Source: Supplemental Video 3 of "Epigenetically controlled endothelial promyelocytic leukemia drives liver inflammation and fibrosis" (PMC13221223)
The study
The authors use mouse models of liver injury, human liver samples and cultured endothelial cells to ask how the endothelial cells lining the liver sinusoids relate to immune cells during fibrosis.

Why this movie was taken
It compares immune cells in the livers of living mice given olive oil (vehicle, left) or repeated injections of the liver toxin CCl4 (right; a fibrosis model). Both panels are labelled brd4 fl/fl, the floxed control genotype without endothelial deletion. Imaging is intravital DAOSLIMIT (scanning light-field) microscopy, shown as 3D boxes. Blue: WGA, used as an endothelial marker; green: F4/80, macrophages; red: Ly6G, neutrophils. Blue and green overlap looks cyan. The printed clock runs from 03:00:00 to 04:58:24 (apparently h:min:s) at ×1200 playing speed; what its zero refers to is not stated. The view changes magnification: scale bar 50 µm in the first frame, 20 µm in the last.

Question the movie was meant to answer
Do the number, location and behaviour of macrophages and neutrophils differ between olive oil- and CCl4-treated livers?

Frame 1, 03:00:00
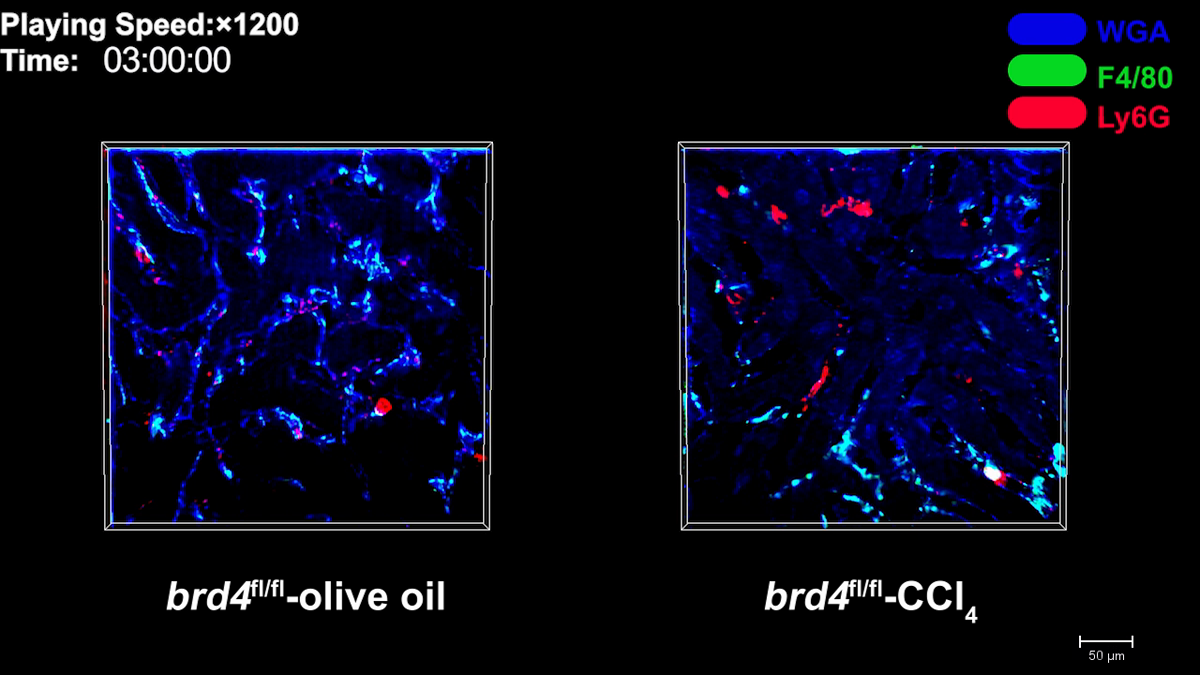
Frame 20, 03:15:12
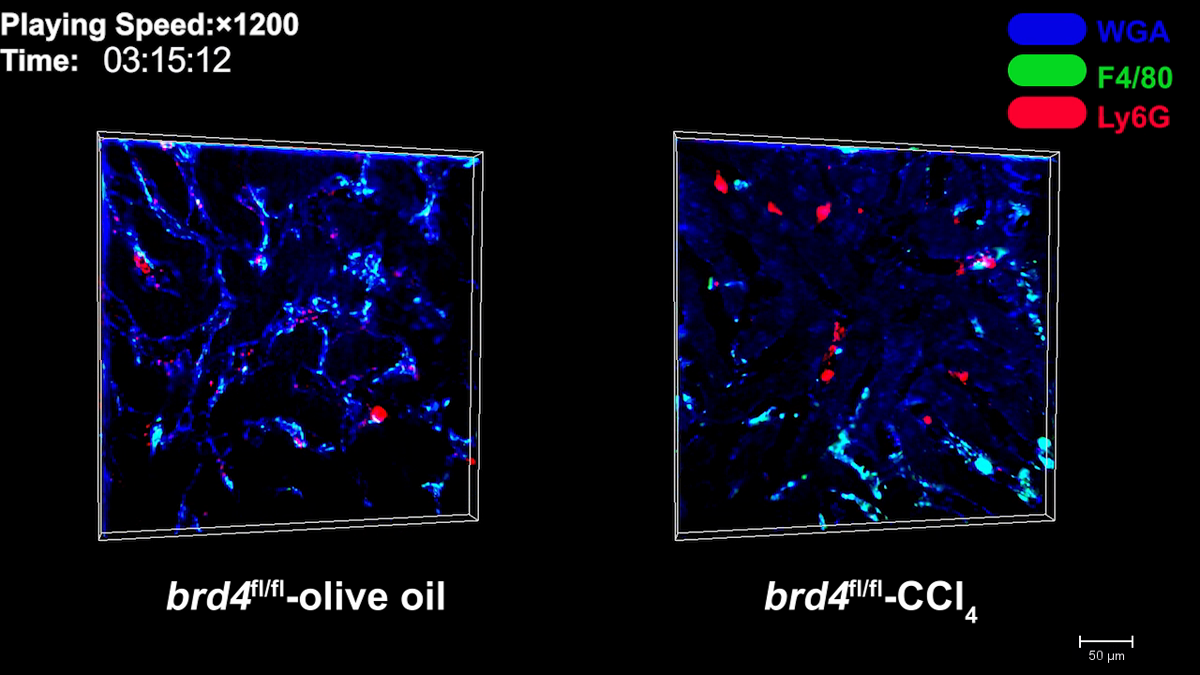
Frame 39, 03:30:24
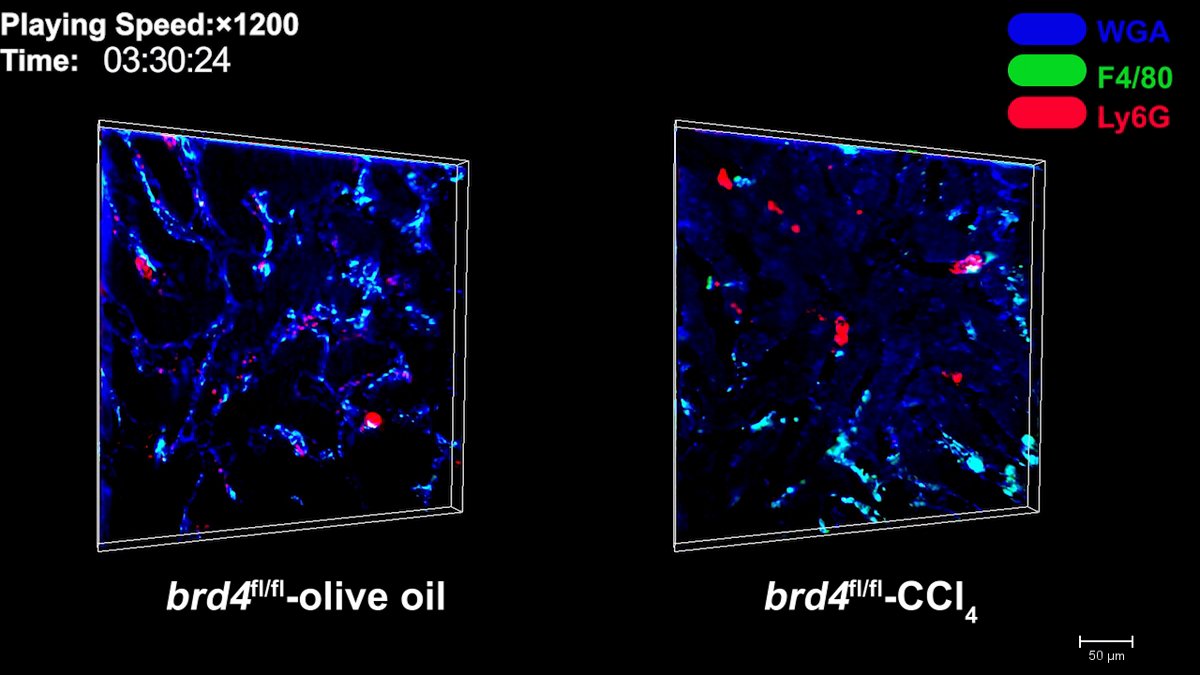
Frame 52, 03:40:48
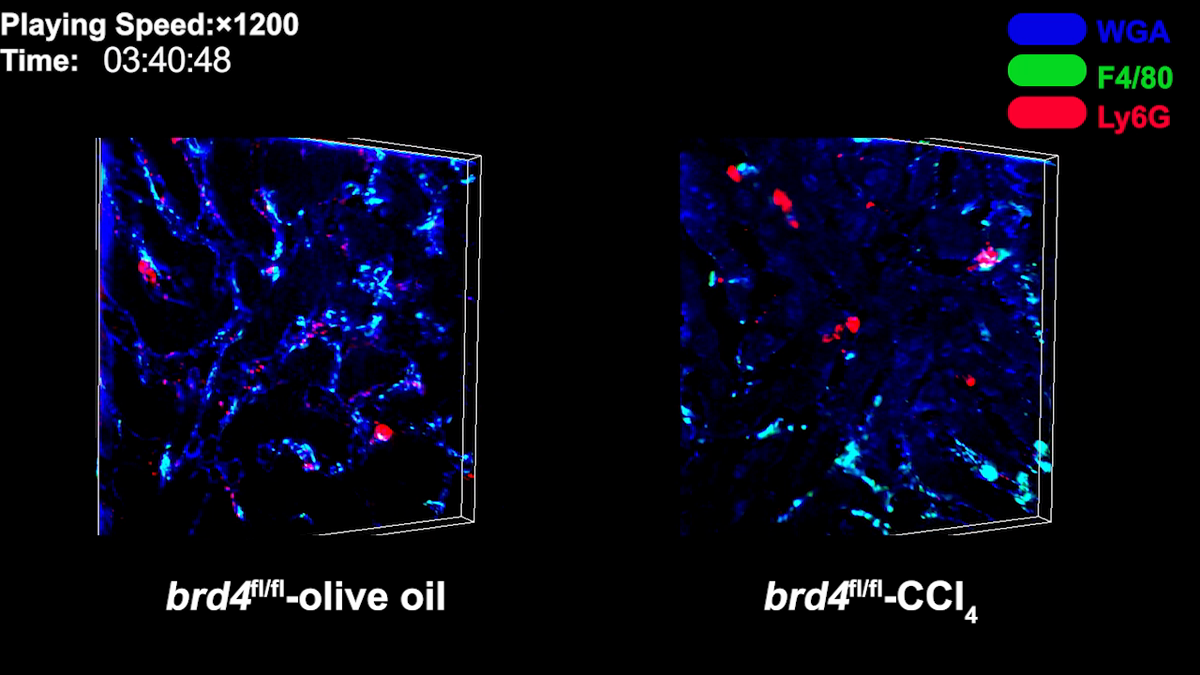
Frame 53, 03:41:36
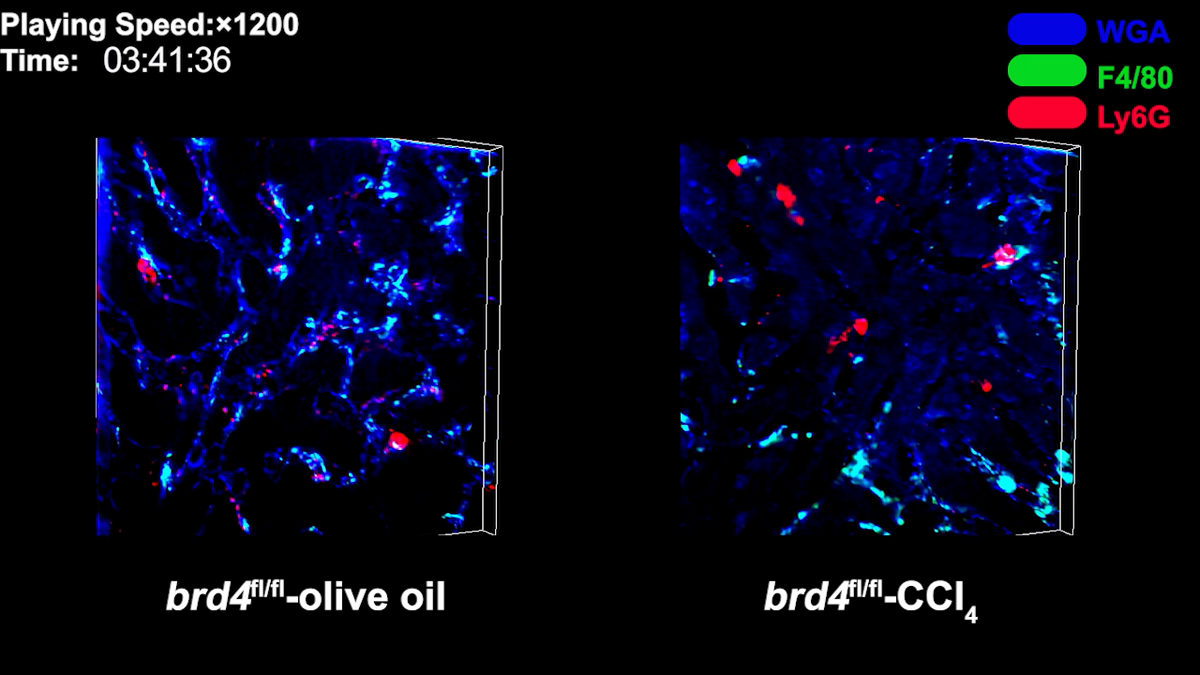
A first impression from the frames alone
Neutrophils repeatedly use one perimacrophage pocket and one exit marked by immobile Ly6G specks, with a near-simultaneous hand-over at about 04:07. Seen: neutrophils occupy this pocket at about 03:00-03:14, 03:28-03:37, 03:49-04:08 and 04:07-04:58. Three departures fade along the same specks. In frame 85 a departing body lies near the specks while new Ly6G outline lies beside the macrophage, so at least two cells probably used it. Known: neutrophils can leave membrane fragments behind, and macrophages can present chemokines and adhesion cues. Inference: the pocket may be a parking niche, or the specks may mark a trail deposited by earlier cells that guides later ones. A single sinusoid branch that permits only this route would look the same.

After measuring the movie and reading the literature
Neutrophil visits to one liver vessel pocket
In one fibrotic mouse liver, white blood cells called neutrophils appear four times in one small site beside a macrophage and three of those four visits end past the same row of stationary specks; the cause is untested, but a single open vessel route, with focus drift blurring the record, would explain it.

The tests that would settle the cause cannot be run on this movie: there is no lumen label, no recoverable depth, no cell identity and no matched sites. What follows is one site in one animal.

The CCl4 panel was stabilised on four landmarks so that the site could be followed through the zoom. It lies just below an F4/80 macrophage. Ly6G-positive bodies occupy it four times: frames 1-18, 36-46, 62-83 and 85-146. The first reader's timing is essentially right. Three of the four visits end with a body sliding to the same pair of stationary specks; the last is still fading there when the movie stops.

The first visit ends differently. The cell disappears in place in one step together with specks that have nothing to do with it, including one beyond the macrophage, and the panel's vessel pattern changes at that step. The imaged plane probably shifted, so the long gap afterwards is not proven empty. Focus is not the whole story: one speck near the exit mostly stays visible in that gap, a cell reappears while three specks are still missing, and later two of four specks follow the neutrophil signal (rho 0.47 and 0.68) while two do not (0.05 and -0.15).

The specks were present in frame 1, before any recorded exit, and similar ones lie off the route. One speck fades and returns as a cell passes at frames 42-47, so redeposition remains possible once. Nothing shows that cells read them.

The hand-over is a single event. At frame 84 the pocket is empty and a body sits at the exit; at frame 85 a ring appears in the pocket while the body remains; at frame 87 the body is gone. Frame 86 repeats frame 85, so the two objects share one acquired image. A similar split at frames 98-102 rejoins. Two cells are slightly favoured, about 55%.

A vessel segment with one usable outlet is the simplest account, about 55%. The site is WGA-positive when empty, but no brighter than much of the panel, so this is inference. Ly6G signal also persists beside a macrophage in the vehicle panel, so fibrosis need not be the reason.

Figure 1D plots only cell counts. Strings of Ly6G-positive remnants behind liver neutrophils are published, as are shared dwell and exit sites in other vessels; successive neutrophils in liver and lymph-node capillaries more often separate. What is left as new is this one repeated use and one rapid possible replacement: a mild curiosity.

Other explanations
1. Macrophage-made parking niche (about 15%). For: three of four visits last many minutes next to F4/80. Against: one site, no matched sites; Ly6G signal beside a macrophage also persists in the vehicle panel.

2. Speck trail guiding later cells (about 6%). For: three of three in-plane exits pass S1/S2; neutrophil trails that guide CD8 T cells are cited in PMC7806483. Against: specks predate every recorded exit; similar specks (S0, U) lie off the route. For redeposition: S1 falls to zero at frames 42-45 and returns at 46-47 just as a cell passes, while U stays missing, so panel focus alone does not explain it; one event.

3. One cell crossing in and out of the slab instead of a hand-over (about 45% for the single 04:07 event; can coexist with the others). For: ring outlines; the split at 98-102 that rejoins; long thin neutrophils elsewhere in the field; total red roughly similar at frames 83-88. Against: empty pocket at 84, then a ring over one cell diameter from a compact body at 85. Two cells: about 55%.

4. Random reuse of a place by a few cells (not tested; remaining probability). Three exits cannot exclude it.

5. Pure rendering artefact (under 5%). Against: bodies slide over several frames while landmarks stay put.

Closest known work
Nearest: PMC11994454 (opened, selected passages). Living mouse liver, Ly6G and WGA: neutrophils leave strings of immobile retractosomes in vessels, which coarser imaging shows as several-micron objects. Same organ, labels and kind of speck row; repeated use of one exit is not in the passages read.

PMC6456621 (opened): hotspots used by at least three neutrophils, dwell over 20 min, three leaving by one exit within 5 min. Same pattern; differs in being wall crossing in stimulated vessels (cremaster named).

PMC7220926 (opened): in liver and lymph-node capillaries 23 of 32 consecutive pairs took different branches. Opposite tendency.

PMC7806483 (opened): neutrophil-derived trails, guiding of later immune cells cited.

PMC10172145 (opened): retraction fibres and whole-field motion in liver light-field imaging.

PMC9672103 (abstract only): mast-cell-directed hotspots.

Left as new: only that one macrophage-side site in a CCl4 liver was visited four times, with three exits on one side and one rapid possible replacement.

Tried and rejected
- Frames 19-35 as a proven empty pocket: not accepted, because three specks vanish with the cell; not disproved either, since S1 mostly stays and a cell is later seen at that focus.
- Specks laid down by the recorded exits: no lasting new speck; S2 bright at 87 dims at 93-100 and recovers with no exit. Exception: S1 at 42-47.
- Focus as the full account: S1 and S2 do not follow pocket red.
- WGA haze as proof of a lumen: 42 is within the ordinary panel range.
- WGA texture correlation before frame 78 as a focus measure: confounded by zoom and rotation; only neighbouring frames used.
- Total red as a cell count: display saturation and focus make it unreliable.
- Replication in S2, S4, S5: no Ly6G.

